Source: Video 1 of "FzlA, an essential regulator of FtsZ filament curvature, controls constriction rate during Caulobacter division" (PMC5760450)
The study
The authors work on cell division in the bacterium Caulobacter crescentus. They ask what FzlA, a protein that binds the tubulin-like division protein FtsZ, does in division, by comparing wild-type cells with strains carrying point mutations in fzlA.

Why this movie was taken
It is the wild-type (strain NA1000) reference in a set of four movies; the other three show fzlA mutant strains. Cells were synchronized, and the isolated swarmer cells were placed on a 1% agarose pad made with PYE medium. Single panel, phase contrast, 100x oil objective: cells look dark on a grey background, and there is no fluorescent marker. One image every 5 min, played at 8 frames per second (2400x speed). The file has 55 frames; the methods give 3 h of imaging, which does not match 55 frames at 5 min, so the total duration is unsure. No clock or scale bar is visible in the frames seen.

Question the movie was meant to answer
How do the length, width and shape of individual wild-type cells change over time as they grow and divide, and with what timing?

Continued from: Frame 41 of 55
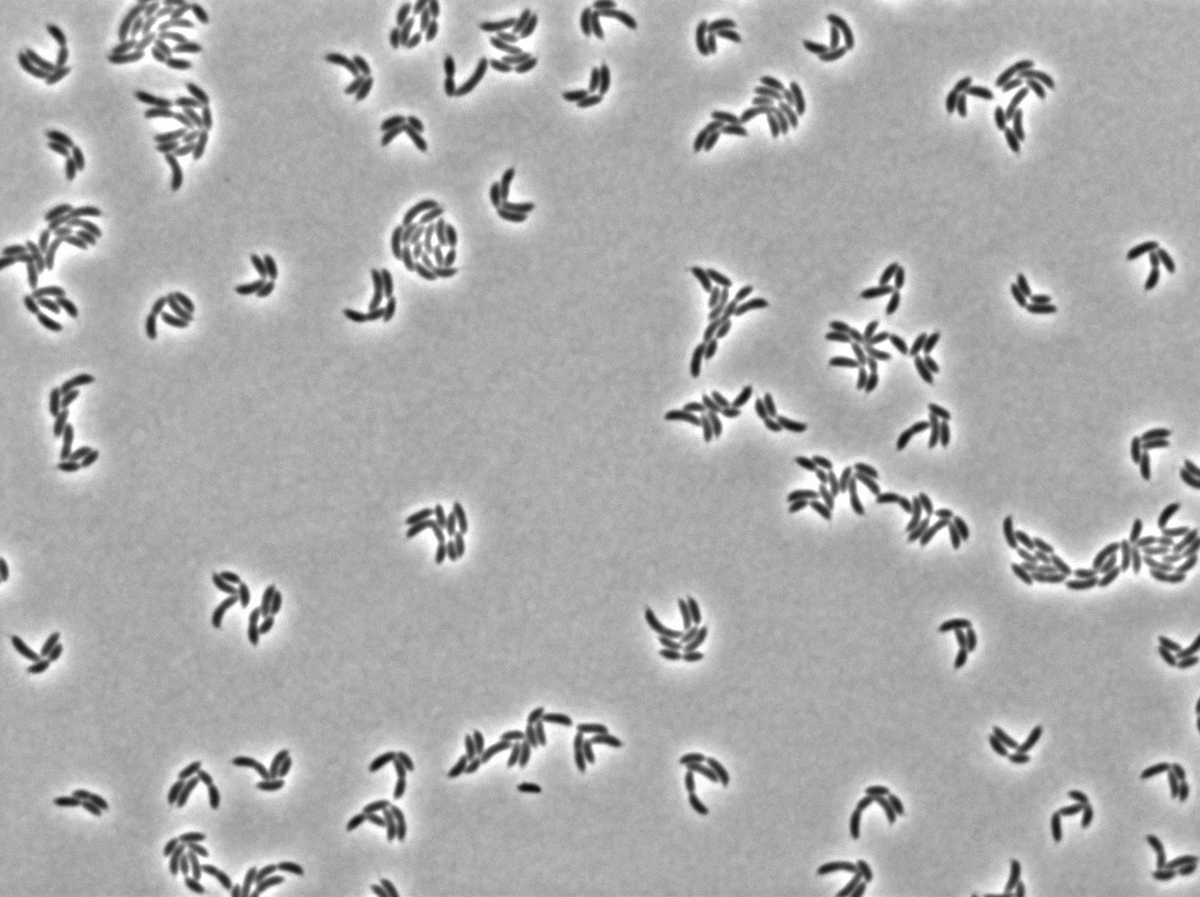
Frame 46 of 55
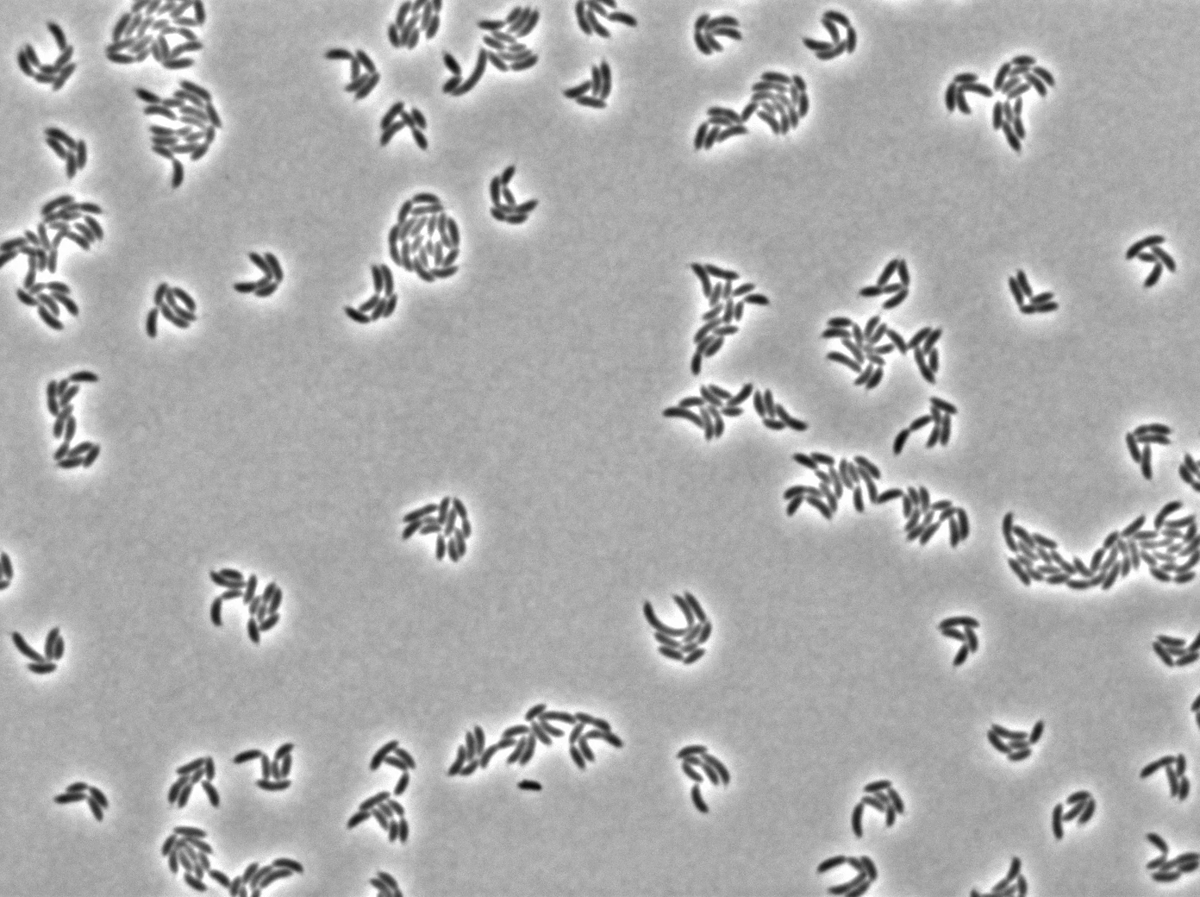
A third division round is spreading, led by the larger daughter of each earlier division. By the end about two thirds of the isolated families show a new waist or a split beyond the four-cell stage. In one small family, a smoothly arched cell beside its short relatives becomes two angled lobes within about 15 to 25 minutes, and hooked long cells in several other isolated families likewise resolve into two bodies. These are not late sisters: followed back, each is a product of the second division in the lineage that divided first, dividing again about 65 to 80 minutes after its last waist. They are probably stalked cells cycling without the swarmer's long G1, although their poles remain unidentified. One long crescent along the outside of its family is still smoothly curved without a waist, but it last divided only about an hour ago, so it is not clearly late.

The short daughters born earlier are lengthening, filling gaps within families and pressing the round microcolony and the chain into tighter packing. Two neighbouring families now touch after a cell swings across the gap between them within about 5 to 10 minutes, probably a hinge or neck giving way under growth pressure. Crowding hides waists inside the larger groups, so this timing rests on isolated families. Width stays similar, and the very small cell has not visibly pinched.

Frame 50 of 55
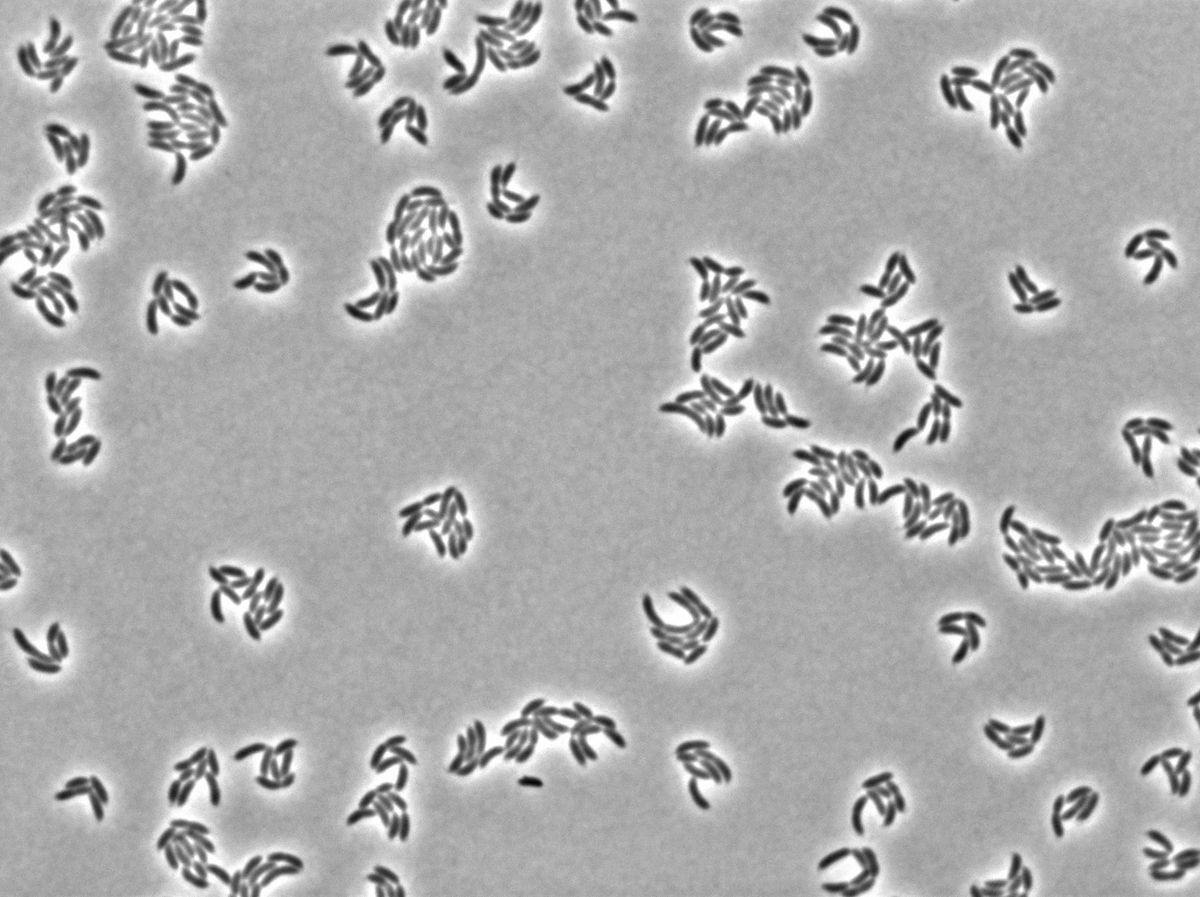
The third round reaches nearly all isolated families: over about 20 minutes new waists appear and several third divisions finish. In one family the arched outer cell, a product of an earlier split, resolves into two angled bodies; in the family below the rosette's neighbour, a long arm with a deepening waist parts into two cells, leaving a dark, curved newborn at its tip. Other cells are elongating between divisions at similar width, so families now hold cells at every stage and little of the original synchrony remains. The long crescent outside its family narrows at one point by the end, about 75 to 80 minutes after it last divided, so it too is entering its next constriction on a nearly normal schedule.

Lengthwise growth also joins families. The triangular family closes its gap to the rosette, while the family below reaches the rosette's other neighbour, and the round microcolony meets the adjacent arc. These contacts develop gradually, fitting steady pushing by elongating cells rather than sudden neck failure. Packing hides constrictions in the largest groups. The very small cell remains unpinched and has lengthened by no more than about 15% since the start, so it is probably damaged or dormant rather than merely slow.

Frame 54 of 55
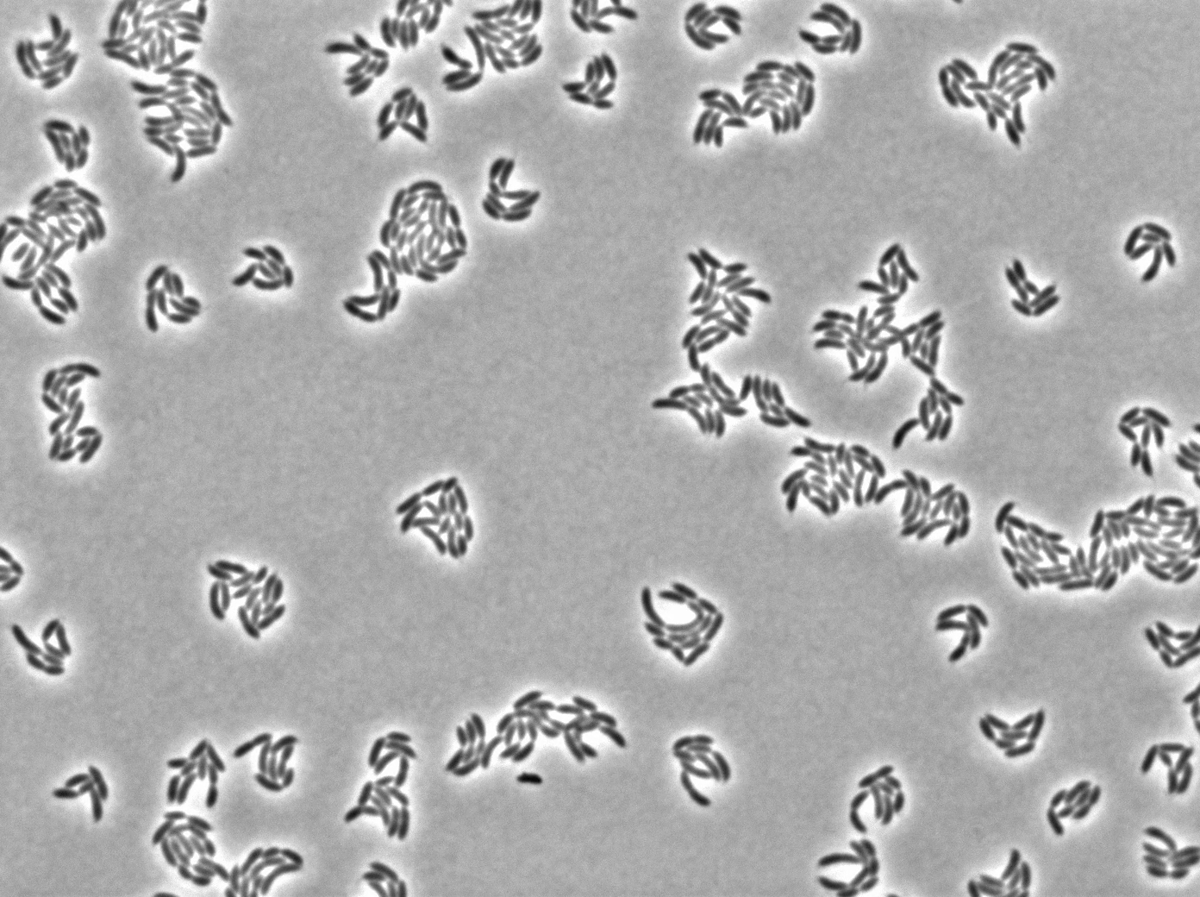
The third round is finishing and the fastest lineages start a fourth. Over about 20 minutes the last isolated families complete third-round splits, taking many to six to eight cells. In at least three families the large outer cell born of the third division already shows a new waist, about 60 to 70 minutes after the previous one. These are probably stalked cells retained through successive divisions, though poles cannot be seen. Dividing and elongating cells keep a similar width, so growth remains lengthwise.

The long crescent outside its family now divides: its waist becomes a pale gap and two bodies meet at an angle. Its cycle took about 85 minutes, so it was long but not blocked. The dark, curved cell below the rosette's neighbour is a newborn that is lengthening again.

Most families change gradually. One small ring-like family instead opens within a single 5-minute step as a cell already pinched at a narrow neck comes apart and one lobe swings inward, fitting sudden failure of that neck. Elsewhere lengthening cells close gaps, and the round microcolony packs tightly. The very small cell shows no clear growth.

First waists at about 55 to 90 minutes and later ones 60 to 75 minutes apart in the leading lineages agree with the PYE growth rate only if frames are 5 minutes apart, about 4.5 hours in all, rather than the stated 3 hours.

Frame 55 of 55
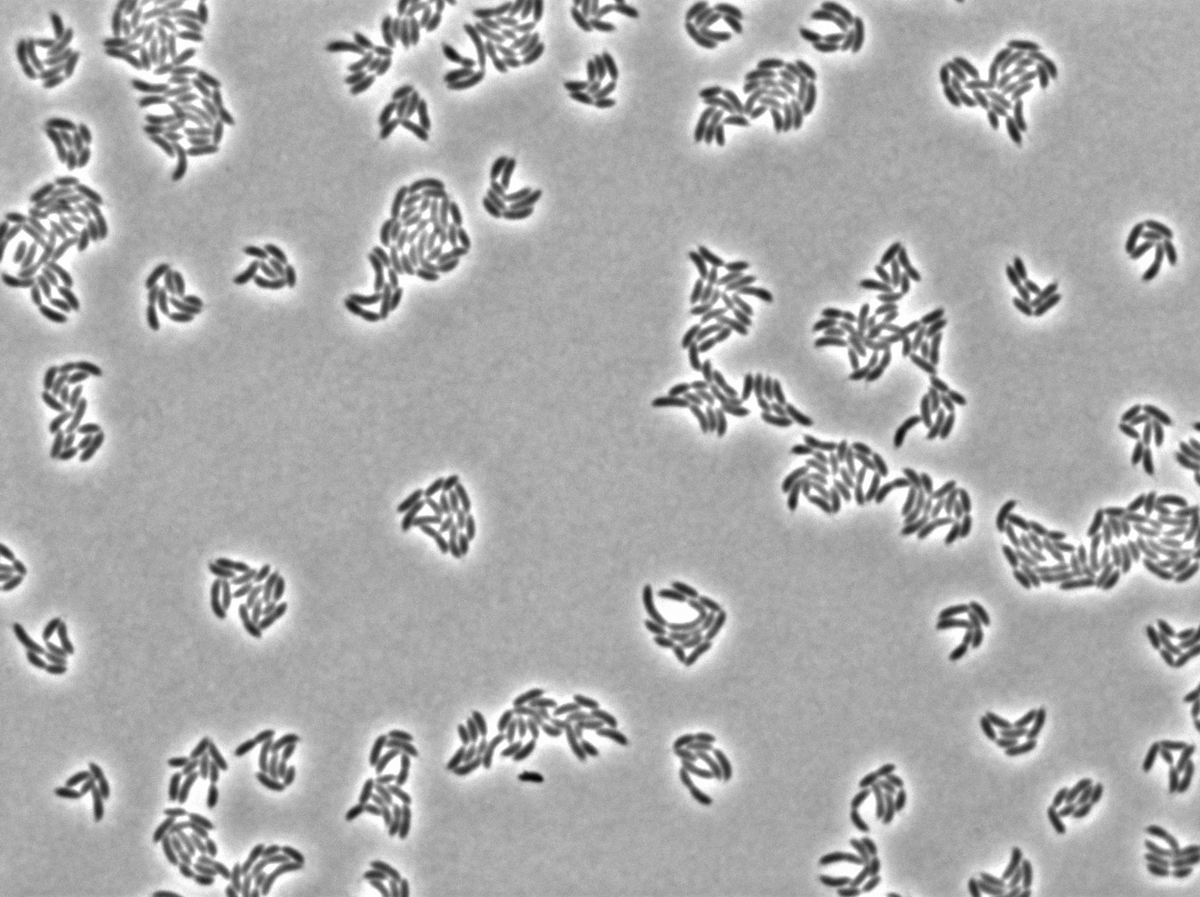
The cells show almost no elongation or change in width over this last 5-minute step. At the growth rate known for PYE, one step adds only about 4 to 5% in length, so the stillness reflects slow, continuous wall growth rather than arrest. Most families keep their arrangement, but in a few, including the long row of joined families above the very small cell, daughters shift abruptly against their neighbours, probably as a neck or pole contact gives way under growth pressure. The newest waists in the leading lineages persist, which supports a fourth round starting there. The two halves of the divided crescent stay apart, and the very small cell is unchanged.

Across the movie, wild-type cells elongated at nearly constant width, narrowed at a single waist and separated into short, tapered, curved daughters, while lags between sisters eroded the initial synchrony. This is the pace and shape against which the *fzlA* mutants can be compared. The movie alone cannot show what FzlA or FtsZ did at those waists.

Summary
Synchronized swarmer cells lengthened by adding wall along their axis, then narrowed at one waist, where FtsZ, with FzlA bound, probably directed inward synthesis of two new poles. On 5-minute frames, most cells elongated without a waist over the first 40 minutes, by about 19%, then by about 31% in the next 35 minutes, an acceleration that fits the known slow growth of swarmers in G1 [PMC11474046]. Waists were widespread by about 75 minutes, and nearly all cells were two-lobed or divided by about 110. Necks often folded before the lobes separated.

Second constrictions began in some daughters around 130 to 145 minutes, almost always in the larger sister, while the other lagged. About two thirds of isolated families held four cells by 180 minutes, and all that had been growing had at least four cells or lobes by 200. A third round began at about 190 to 200 minutes in the first-dividing lineages and had reached nearly all isolated families by about 245; the leaders showed a fourth waist at 255 to 270. In other work, stalked daughters replicate almost at once while swarmers first pass through G1; that would explain the lag, but poles could not be identified here. Growth finally packed families into contacting microcolonies. The stated playback speed and the growth rate both fit 5-minute frames; if imaging really lasted 3 hours, these times shrink by about a third.

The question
The movie answers this partly. Wild-type cells clearly lengthen before dividing (frames 1–9), constrict at one, often off-centre waist (frames 9–16), and separate into short, tapered, curved daughters (frames 16–23). Width stays similar within the resolution of phase contrast, except at the waist. Timing is readable: first waists widespread by about 75 minutes, then new waists every 60 to 75 minutes in the leading lineages, with sisters staggered by roughly 20 to 50 minutes (frames 26–54).

Relative growth can be measured, but absolute length and width are not available without a scale bar. Constriction onset and final separation are blurred by resolution, folding and later crowding. What FzlA contributes requires comparison with the mutant movies.

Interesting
First, size predicts order: in 22 of 23 isolated families the daughter that divided first was the larger one (the exception had nearly equal sisters), usually by about 20% in outline. The larger cell is probably the stalked daughter, but a head start in size and a missing G1 would both produce this. The order is well supported; the cause is a guess. A stalk or holdfast stain with a replication-origin marker, or families sorted by equal sister size, would separate size from cell type.

Second, one very small cell lengthened by no more than about 15% and never constricted, yet stayed dark, so it probably had not lysed. At the start it was only slightly shorter than the shortest normal swarmers, so its failure is one of growth rather than of birth size alone. It could be dormant, damaged or lacking a chromosome. DNA staining, a membrane-potential dye and longer imaging would separate these.

Third, cells fold at the waist before or during separation, then sometimes swing apart within one frame. A flexible neck may store bending stress while the agar resists growth. Folding is clear, sudden release probable. Faster imaging with a membrane or periplasmic marker, varied agar stiffness, and a crescentin mutant would test how confinement and curvature contribute.

